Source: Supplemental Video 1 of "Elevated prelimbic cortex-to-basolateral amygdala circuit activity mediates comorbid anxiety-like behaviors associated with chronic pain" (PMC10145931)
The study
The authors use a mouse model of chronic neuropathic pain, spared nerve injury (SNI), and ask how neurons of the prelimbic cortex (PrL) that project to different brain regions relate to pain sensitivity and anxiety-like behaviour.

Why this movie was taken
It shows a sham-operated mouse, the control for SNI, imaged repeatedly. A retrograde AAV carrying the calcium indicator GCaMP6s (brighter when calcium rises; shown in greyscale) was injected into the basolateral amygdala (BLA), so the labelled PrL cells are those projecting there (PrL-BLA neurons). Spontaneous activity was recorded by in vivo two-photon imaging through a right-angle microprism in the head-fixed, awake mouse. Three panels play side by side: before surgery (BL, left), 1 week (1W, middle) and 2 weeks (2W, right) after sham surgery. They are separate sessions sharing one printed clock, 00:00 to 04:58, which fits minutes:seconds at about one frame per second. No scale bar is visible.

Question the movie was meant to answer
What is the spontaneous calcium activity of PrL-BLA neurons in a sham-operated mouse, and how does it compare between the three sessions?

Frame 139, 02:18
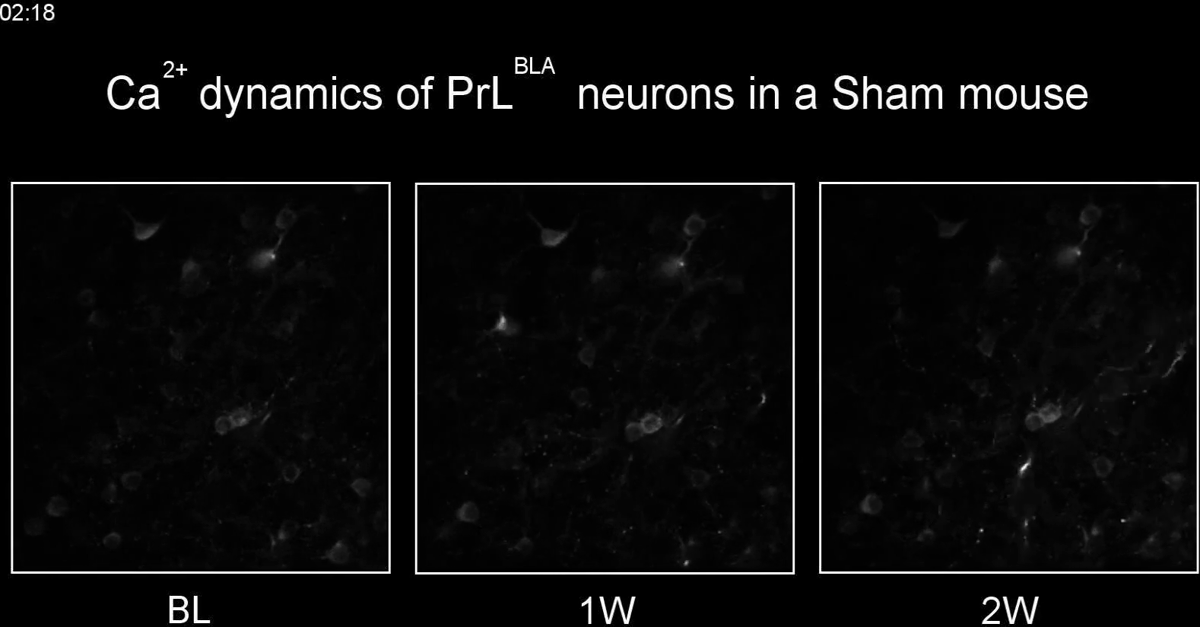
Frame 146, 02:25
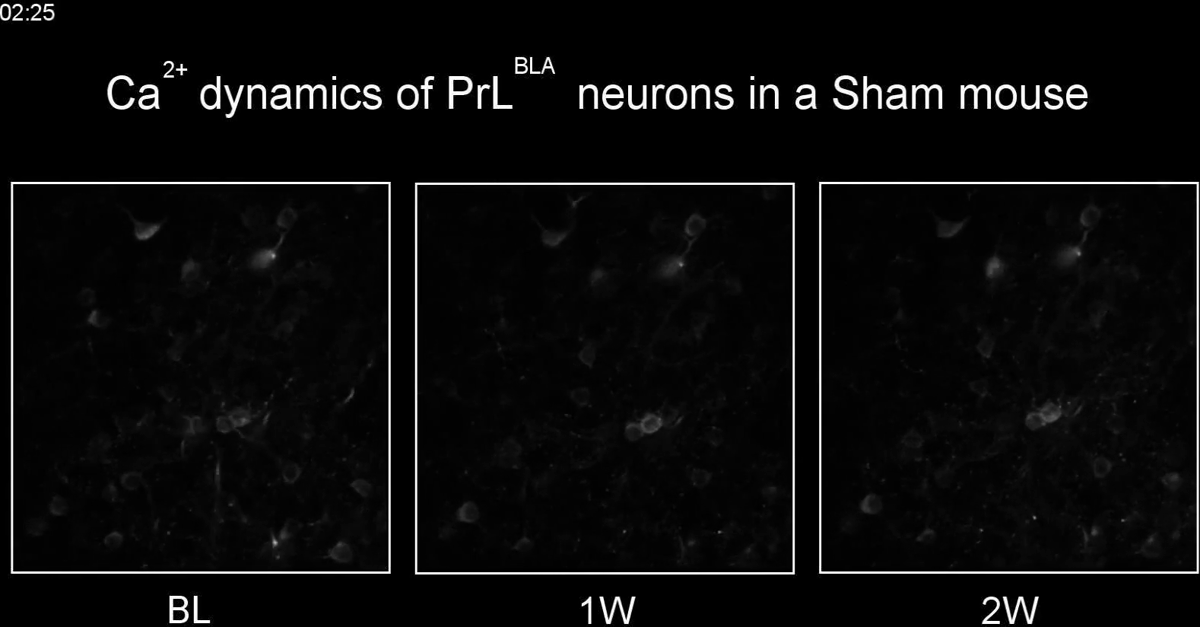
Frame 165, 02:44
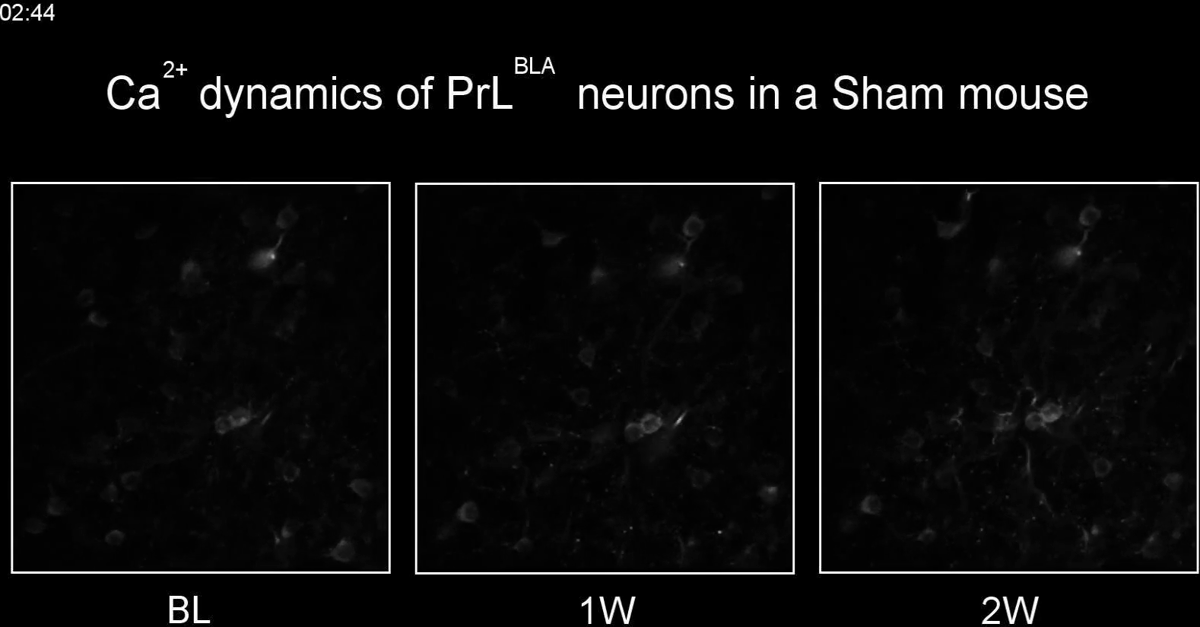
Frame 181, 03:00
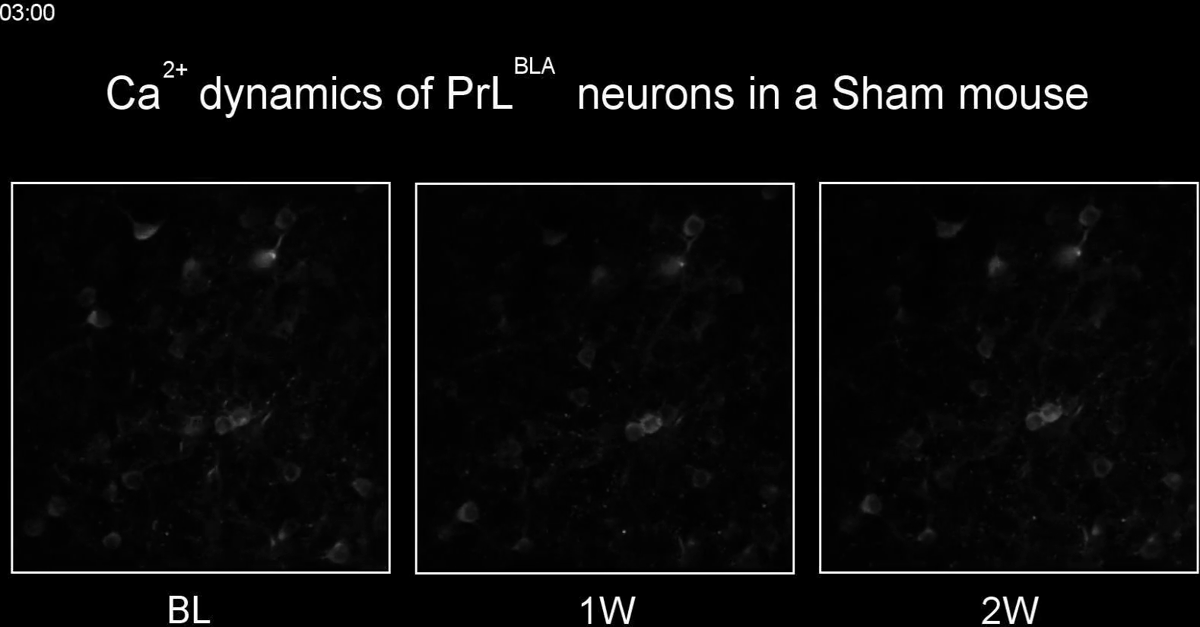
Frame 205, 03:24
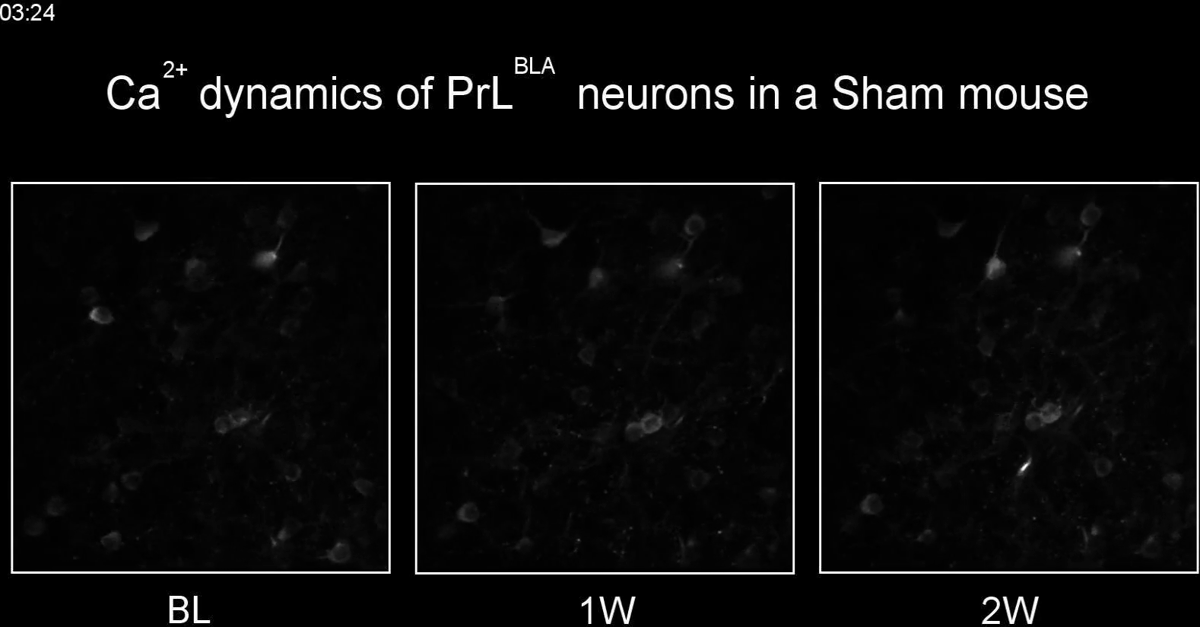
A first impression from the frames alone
One left-hand neuron is preferentially active while the tissue is displaced. Seen: at baseline this soma flares at 01:51, 01:58, 02:04, 02:27, 02:32, 03:18 and 03:23, mostly in periods when the upper-edge soma drops below resting brightness. Its largest 2W event (04:55, still bright at 04:58) also falls in a displaced period. It falls to rest within these periods and its dendrites light at 2W, so a shift alone is a poor explanation. Established: movement and arousal modulate cortical cells and can move the brain in head-fixed mice. Inference: it may be a movement- or arousal-related PrL-BLA cell. Flares at 1W (for example 02:18) occur without a clear shift, so movement may not be required.

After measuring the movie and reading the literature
One prefrontal neuron often fires when tissue shifts
In one control mouse, a prefrontal neuron projecting to the amygdala lit up more often than chance when the image jittered, perhaps because the mouse moved, and before surgery a bright neighbour went dark seconds later, probably by falling quiet and not by sliding out of focus.

The first reader proposed that one left-hand neuron is active while the tissue is displaced, using the loss of a bright upper-edge neuron as the sign of displacement. The flares are real, the link to motion holds before surgery and is weaker later, and that sign is unsound.

The limits come first. No behaviour was recorded, so movement or arousal as the cause is untested. Only 9 of 17 detected motion bouts contain a flare, and at 2 weeks the link rests on one bout: without it the correlation is 0.02.

The left neuron brightens 3 to 11 times, with its dendrites lit at 2 weeks. I measured motion far from it, as loss of match to static structure. At baseline the two correlate at 0.50, p 0.004, and at 0.42 or more with any one bout removed. Ten of 14 baseline events and 6 of 9 at 1 week lie near motion, more than chance (p 0.02 and 0.017); at 2 weeks 2 of 6 do. At 1 week displacement is tiny, so that result could partly reflect other cells' activity.

The upper neuron is a separate matter. Only 2 of 7 listed flares fall while it is dark. At baseline it fades over 7 to 9 seconds in 3 of 3 main bout periods and is still dark when nearby structure is back in register (frames 211-215), while ten reference somata stay within 14%. A tonically active cell falling quiet is the simplest reading, inferred. At 2 weeks the surrounding image matches poorly (0.548 against 0.83), so focus loss there is not excluded. At 1 week there is no deep dark spell and the two cells rise together (r 0.50), against a fixed antagonism.

I think it likely, about 60%, that the left neuron is recruited by behavioural states that also move the brain. Chance and a partial focus effect remain.

The paper plots what appear to be these cells as C1-C3 in Supplemental Figure 2E, as examples of unchanged activity in sham mice; the traces seem to come from different time windows. It corrects motion and repeats recordings with substantial movement; I found no analysis of activity against movement. Frontal neurons that rise or fall with running are known in anterior cingulate cortex (10.0% and 7.6% of units), and movement-suppressed cells elsewhere in cortex. What remains new is only the projection identity, in one mouse: a modest lead. The deciding test is a red structural label, faster imaging and behavioural tracking of the same cells.

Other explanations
1. Chance overlap of a bursty cell with few motion bouts: about 20%. For: 2W not significant, 8 of 17 bouts empty, L was singled out after the fact. Against: BL p 0.004 with any bout dropped; event test p 0.02 (BL) and 0.017 (1W).
2. Focus shift: about 10% for L, higher for U at 2W. Against for L: 5-10x flares with dendrites, return to rest within moving periods. Against for U in BL: slow decay, and still dark at 211-215 with structure back in register. For: match around U falls to 0.548 at 2W and 0.781 in BL 115-122; some reference somata dim about 10-17%.
3. The motion measure picks up neural activity: about 10%, chiefly at 1W where displacement never exceeds 0.54 px and the bouts may be decorrelation by active cells. Against in BL: it appears as displacement up to 1.1 px on a static mask.
4. L drives local inhibition of U with no role for movement: untested. Against a fixed antagonism: L and U rise together at 1W (r 0.50) and are uncorrelated in BL (0.07).

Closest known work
Nearest, opened: PMC8116624, tetrodes in mouse anterior cingulate cortex: 36 units (10.0%) rose at run start and 26 (7.6%) fell and rose again at stopping. Same: medial frontal on and off cells. Differs: running task, no projection identity, measured behaviour.
PMC11136495 (opened): two-photon mesoscope; walking-activated neurons and others suppressed in movement or arousal. Same: opposite modulation in awake mice. Differs: dorsal and lateral cortex, not projection-defined.
PMC11134306 (opened, passages only): two-photon calcium and noradrenaline imaging in L2/3 prelimbic cortex with spontaneous locomotion. Nearest area and method; no on/off split in the passages read.
Abstract only: PMC8277349 (dmPFC ensembles in conditioning); PMC7318612 (z-motion artefacts).
What is left as new: only the projection identity, one PrL-BLA cell of this kind in one mouse. None of 8 searches returned such a report.

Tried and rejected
Repeated frames: none. First shift routine failed on a software argument and was replaced. U-motion same-time correlation: 0.11 in BL, p 0.39; M-motion -0.28, p 0.23. L-U anticorrelation: absent (BL 0.07, 1W 0.50, 2W 0.21). M silenced by motion: dropped as a claim; in BL it stays quiet long after the bouts; at 2W it is flat from 287 (sd 0.84, lowest earlier 13-frame sd 4.18), one bout only. U low (<0.6) in hand-set BL bouts 63% against 9% outside, p 0.03, but post hoc; likewise the 66% of L activity in those bouts, p 0.003. U also dips below 0.6 with no bout (BL 263-265, 274-276; 1W 216-225). The earlier statement that L starts with motion in "all four bouts" concerned four chosen large bouts (110, 146, 198 in BL, 285 at 2W); the unselected count is 9 of 17.

